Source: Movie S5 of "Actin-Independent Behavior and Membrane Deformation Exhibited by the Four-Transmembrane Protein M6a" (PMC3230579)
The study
The authors over-express M6a, a neural membrane protein of the proteolipid family, in cultured cells. They characterise the thin protrusions that form, which they call membrane tubules, using live imaging, lipid and cytoskeleton stains, drugs and an anti-M6a antibody.

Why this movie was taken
It is one of a set in which tubular fragments are filmed while a reagent is added to the medium. Here the reagent is methyl-β-cyclodextrin, used to deplete cholesterol and so disrupt lipid rafts. Single greyscale panel of wide-field fluorescence; the bright signal is RFP-M6a (M6a tagged with red fluorescent protein). Images were captured every 10 s. The label "MCD" at upper right marks when the drug is present (10 mM in the caption; the Methods say 5 mM). No clock is visible in the first and last frames. A small mark at lower left may be a scale bar; its length is not stated. The cell line is not stated for this movie (COS cells are used in several related ones). The paper does not identify the large bright object in the frames.

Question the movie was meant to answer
Do the shape or movement of the RFP-M6a-labelled tubules differ between the periods without and with methyl-β-cyclodextrin, and if so how?

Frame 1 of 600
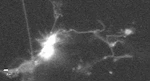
M6a is a four-pass neuronal membrane protein of the proteolipid family, and over-expressing it makes cultured cells form thin membrane tubules, which RFP-M6a marks here. In other work M6a associates with cholesterol-rich membrane and promotes filopodia and neurite outgrowth. A tubule's shape reflects membrane bending and tension, any cytoskeleton inside, and attachments to the substrate or other membrane. Methyl-β-cyclodextrin extracts cholesterol, so the experiment asks whether raft-like organisation helps sustain the tubules' shape or movement.

No MCD label is present, so this is the untreated state. RFP-M6a is concentrated in a large, saturated mass, possibly a rounded cell body or a heap of folded membrane, with short spikes radiating from it. A long tubule leads from this mass into a branched network with three-way junctions and brighter swellings, where membrane has probably accumulated or the tubules are anchored. One separate tubule runs nearly straight, as expected if it is held under tension between attachments, whereas others bend or end in a curved tip and are probably slacker. A dimmer, broader sheet of labelled membrane adjoins the mass. A single frame cannot show motility, so the movement before the drug will be the baseline.

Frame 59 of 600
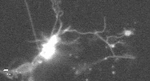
Before any cholesterol extraction, the tubules are already mobile, with a stable, anchored framework carrying flexible free ends. The main three-way junctions and the brightest swellings of the branched network barely move, so they are probably attached to the substrate or other membrane. Between them, tubules bend and shift. The unattached branch swings repeatedly, from hooked to extended, hooked again, then upright, with no steady direction. This supports the earlier idea that curved tubules are slack, and suggests thermal bending or fluid flow, though cytoskeletal forces cannot be excluded.

Around the mass, RFP-M6a-labelled spikes change position and length. One beside the upper tubule lengthens until it reaches toward the membrane cluster above. Near the far end of the network, a tubule comes into view and is gone by the end, through retraction or by leaving focus. The long separate tubule stays straight while shifting sideways, as expected if tension persists while an attachment moves. With no MCD label yet, this is the motility baseline.

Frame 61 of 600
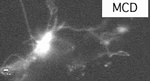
Cyclodextrin has just reached the cells, but the tubule network keeps its overall architecture. The main tubule still leaves the mass, and the principal junctions and swellings keep roughly the same arrangement, so their connections survived the addition. The whole network is displaced together and much of it blurs, which points to a stage or focus shift during drug addition; the dimmer swellings are therefore not evidence of lost RFP-M6a.

Beyond this common shift, flexible parts have rearranged. The upright free branch now slants outward, partly out of focus. The far tubule, a nearly straight bundle before, now appears as separated strands forming a narrow loop, and an arched tubule is visible beside the membrane sheet. Flow from the added medium probably pushed slack tubules or brought others into focus. Cyclodextrin usually takes minutes to deplete cholesterol substantially, so if the nominal 10 s spacing holds here, this abrupt change is more likely mechanical than a raft effect. Later frames must separate the two.

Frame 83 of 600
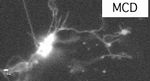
Little more than a minute into cyclodextrin (each captured image fills three frames, so three frames span about 10 s), the tubule network remains continuous and mobile, with no obvious fragmentation or general retraction. The main tubule, its three-way junctions and the swellings sharpen together from about frame 67, while the whole field slides roughly halfway back from its displacement at drug addition. This recovery supports a mechanical jolt with defocus, not loss of RFP-M6a.

The flexible parts still rearrange. The free branch swings from an outward slant to a curved, upright posture, within its pre-drug range. The far tubule's loop closes into a nearly straight line with small bumps, probably as its strands come together. The long separate tubule, which looked forked near the mass where a short spike met or crossed it, now runs straight to the mass's side with only a short spur; the spike probably moved aside. Spikes above the mass look longer, and puncta appear beneath the network, but refocusing could have revealed both.

Membrane tension and flexibility seem largely preserved, though after so short an exposure cholesterol depletion is probably incomplete.

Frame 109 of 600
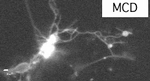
Nearly three minutes into cyclodextrin, the tubules are still motile and rearranging their contacts, with no general collapse. Beside the mass, a tubule that was a blurred band below the main tubule sharpens by frame 89, and a short strut now bridges the two. This closes a loop that persists but changes shape, from an upright, angular strut to a slanted, curved one. The strut may be a new contact, or even membrane fusion, but refocusing may have exposed an existing link or an overlap in depth. By frame 107 the lower tubule's end extends past the strut, as expected if the two cross rather than join end to end.

The free branch leans outward, shortens in view, and ends as a small loop against its parent tubule, probably because its slack tip folded back. The long separate tubule bends near the mass, where its base now meets the upper part, so its straightening was not lasting. Tubules above the mass also converge into an arch. Junctions and swellings persist, so any cholesterol loss so far has not abolished tubule shape or movement.

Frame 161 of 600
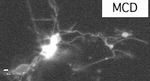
About five and a half minutes into cyclodextrin, the tubules still bend, extend and exchange contacts, so the cholesterol removed so far has not stopped their movement. The branch from the lower swelling reaches much farther by frame 113 and stays long and arched for much of the interval, probably by unfolding or entering focus, though true elongation is possible.

Beside the mass, the loop opens around frame 126, re-forms by 135, and has lost its rounded form by 161. This weakens the earlier fusion idea and favours reversible contact or overlap. Above the mass, a long flexible tubule sweeps through hooks and arches, where only short spikes stood before the drug. It ends as a straight span across to the long separate tubule, but its tip passes slightly beyond at frames 158 and 161, so overlap in depth is likelier than capture of the tip.

Late on, the main tubule becomes wavier and the far arm's branch point shifts toward the swelling, perhaps by sliding or zippering of adjoining tubules. The mass's two lobes are more deeply notched. The two swellings have also come slightly closer, by nearly a tenth of their untreated separation. These changes could reflect altered tension, but a cholesterol effect is not established.

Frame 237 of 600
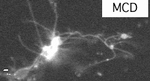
Ten minutes into cyclodextrin, the tubules remain long, flexible and mobile. The straight span beside the mass has gone by frame 170, so any contact with the long separate tubule was reversible or only overlap. That separate tubule now runs straight to the mass's lower lobe, as expected if it stays anchored and tense.

Two tubules rooted on the mass's outer side arch over the membrane sheet at frame 186, point outward by 212 to 224, then swing upward. Moving the same way together suggests fluid flow or shared movement at their bases rather than independent growth. The upper one crosses the separate tubule without obviously bending it, probably at a different depth.

At the top of the upper tubule, the cluster of looped membrane narrows, and its lower end recedes while a single smooth tubule lengthens beneath it. Folded membrane is probably being drawn out into tubule, although the cluster may simply be moving away. The main tubule's waviness eases by the end. The swellings persist but are now about 17% closer together than before the drug, so the network is slowly drawing in without general fragmentation. Any cholesterol removed has not abolished tubule shape or motility, though the extent of depletion is unmeasured.

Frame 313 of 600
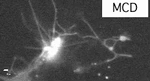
About 14 minutes into cyclodextrin, the tubules still unfold, swing and remodel their junctions. On the main tubule, the short, folded branch becomes a long arm between frames 257 and 263 and stays long. Its abrupt appearance favours unfolding or entry into focus over steady growth.

At the top of the upper tubule, the last looped membrane goes by about frame 299, leaving one thin, nearly straight tubule with small bumps. This fits folded membrane being pulled out under tension, though the remaining cluster could have moved out of view.

The far network changes its connections. The side arm that met the lower swelling joins below it by frame 272, forming a three-way junction that persists. This reverses the earlier shift toward the swelling and supports sliding or zippering of tubules, so that junction is less fixed than my "anchored framework" implied. A strut also encloses a small loop between the two swellings, by contact or fusion.

Beside the mass, a small ring persists past frame 281 and is gone by 299, as flexible tubules cross the upper one. The main tubule looks interrupted at times but is continuous at frames 288 and 305, so defocus is likelier than breakage. Shape and motility persist, without evidence that cholesterol loss drives these rearrangements.

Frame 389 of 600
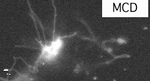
About 18 minutes into cyclodextrin, the tubules still bend and exchange contacts, but the membrane joining the mass to the sheet is changing. That broad RFP-M6a-labelled band grows patchier by frame 364 and is a narrow neck by 389, with small loops beside the arched tubule that already stood there. It may be retracting or reorganising into tubules; refocusing probably contributes, and a cholesterol effect cannot be assigned.

In the far network, the strut between the swellings is incomplete by frame 329 and gone by 338, staying absent while neighbouring tubules are in focus, so that loop was temporary, favouring reversible contact over fusion. The three-way junction below it persists. The free branch straightens, bends and hooks as before, so it remains flexible. The swellings are now more than a quarter closer together than before the drug, and the mass has turned so that its long axis slopes at about 45°.

Above the mass, most sweeping tubules disappear from view by frame 389, while the long separate tubule appears as two kinked strands. A flexible neighbour has probably come to lie alongside it, although unzipping is possible. The swellings and main tubule blur from about frame 365 while the far arm stays fairly distinct, so part of the network probably lies at another depth; this is not evidence of lost M6a.

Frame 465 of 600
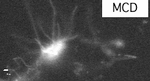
About 22 minutes into cyclodextrin, the tubules still extend and swing, so cholesterol loss to this point has not frozen them. Above the mass, RFP-M6a-labelled tubules reappear in stages: a short one by frame 414, then several long, curved ones by 440. Whether they grew or unfolded into focus is unclear, but their return shows that the earlier disappearance was not lasting loss. The strand beside the long separate tubule swings away, returns and separates again, supporting an independent neighbour over unzipping.

The far arm's tip moves steadily outward from about frame 414, so that the arm reaches roughly 30% farther from the lower swelling within about three minutes. The arm is doubled: two close strands show at frame 395, and a hairpin with a free inner limb by 458. This is therefore a folded tubule extending, with slack or membrane probably fed into it, rather than clear growth of a new tip. The far swelling meanwhile keeps moving toward the lower one, so the framework itself is shifting. The whole network is sharp at 452, so its final blur is defocus, not breakdown.

The notch between the mass's lobes fills in, probably as membrane rearranges or the mass turns. The neck now looks broader and diffuse again, weakening my suggestion of retraction.

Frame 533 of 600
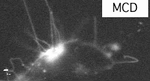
About 26 minutes into cyclodextrin, the tubules still bend and shift their contacts. Above the mass, a strand touching the long separate tubule swings away by frame 488, and a strand meets or crosses it again by 499. The crossing point ends nearer the mass but moves back and forth on the way, and the strand's tip repeatedly passes beyond the tubule, as at frames 512 to 518. A flexible strand sweeping across at another depth explains this better than steady zippering, although brief contact is possible. The neighbouring upper tubule ends as several strands fanning from one bright node, probably where flexible neighbours converge.

The far arm's hairpin persists, and its free limb curls into a rounded hook by 533 while its bend hardly advances. The free limb is therefore slack. The free branch stands upright at several times from 488 but bends or leans between them.

The two swellings draw about a fifth closer during this interval alone, reaching roughly half their untreated separation, and the mass keeps turning. The neck resolves again into narrow strands with puncta, so its earlier broad, diffuse look was probably defocus. The tubule network persists without general fragmentation, and no specific cholesterol effect is evident.

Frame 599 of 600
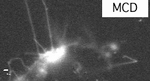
About 30 minutes into cyclodextrin, the RFP-M6a tubules still swing, straighten and change contacts. The strands fanning from the upper tubule cross and shift repeatedly, then leave one nearly straight tubule in focus by the end, favouring transient contact or overlap over a fixed branch point. At frame 569 a strand spans both the upper and the long separate tubule, again probably at another depth. The long separate tubule ends in a tight fork whose node hardly moves: a short, straight strand from the mass meets it there, probably at a more lasting contact.

The far arm keeps its sharp bend in place, perhaps pinned there, while the hook at its free limb opens out, again arguing against sustained elongation. The free branch sways, then fades. Below the neck, a bright clump of labelled membrane appears from about frame 547 and persists, by accumulation or by moving into focus.

The main tubule is crisp and continuous at frame 555 before it dims while the far arm stays visible, so defocus is likelier than breakage. In the branched network, the share of tubule outline that relocates between successive images is about 6%, as before the drug; above the mass it is higher, about 9% against 2%. Motility has not been lost, although cholesterol depletion was not measured here.

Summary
RFP-M6a marks a tubule network joined to a large labelled mass. Tubules pulled between attachments run straight, while slack ones bend, and contacts between them change. Each captured image fills three frames, so at 10 s per image the recording lasts about 33 min. Before the drug (frames 1-59, about 3 min), the free branch already swung and hooked while the main junctions held. Cyclodextrin arrived by frame 61 with an abrupt shift and blur, probably mechanical; the field then slid back and was sharp by frame 83 (about 1 min). Long tubules began sweeping above the mass from about 3 min. Through 14 min, loops opened and closed, branches unfolded, one arm's junction moved from the lower swelling to below it, and the looped membrane on the upper tubule gave way to a single thin tubule. Over 20-30 min, strands crossed and parted along the long separate tubule and the doubled far arm extended, then stayed as a hairpin.

The swellings did not stay put. Their separation was steady before the drug, then fell by 17% by frame 237 and to half by 599, while the far one came about a quarter closer to the mass and the mass's long axis turned by about 40°. The main tubule's final dimness is probably defocus.

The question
The movie answers this partly. Cyclodextrin did not abolish tubule shape or movement: bending, swinging and contact exchange occur without it (frames 1-59) and with it (frames 83-599), and thin tubules persist without general fragmentation. In the branched network, about 6% of tubule outline relocates between successive images before the drug and about 4-10% during it. By contrast, in the companion antibody movie the tubules become almost motionless within about a minute. Above the mass, movement was greater during cyclodextrin (about 4-17% against 2%), mainly because long sweeping tubules came into view. That rise and the drawing-in of the network are the possible drug-period changes; both became evident only after addition, but ageing, tilting or the disturbance of adding medium could explain them. The untreated period is only about one-tenth of the recording, focus falls after frame 365, and there is no vehicle control or cholesterol measurement. A subtle or slow effect therefore cannot be excluded.

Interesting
1. The swellings approach each other and the mass, starting a few minutes after addition. Membrane may be drawn back, or the network may be folding or tilting; the swellings and main tubule blur late while the far arm stays clearer, which favours a difference in depth. I am sure of the projected shortening, but unsure of its cause. Three-dimensional imaging with vehicle and cholesterol-reloading controls would test this.

2. The looped membrane at the top of the upper tubule recedes while a smooth tubule lengthens below it (frames 83-299). Folded membrane may be feeding the tubule under tension, or the cluster may be leaving the field. In other cells, cholesterol extraction itself promotes membrane curvature and internalisation within minutes (PMC6067860), so a drug contribution is conceivable. A wider field, a longer baseline and tether-force measurements would help.

3. Some tubules keep sharp corners, such as the arch beside the sheet (389, 599) and the far hairpin (599), while others curve smoothly. Corners may mark substrate attachments or local cytoskeletal or membrane differences. I am confident they exist, but not why. Interference reflection microscopy with actin and microtubule markers could distinguish these.

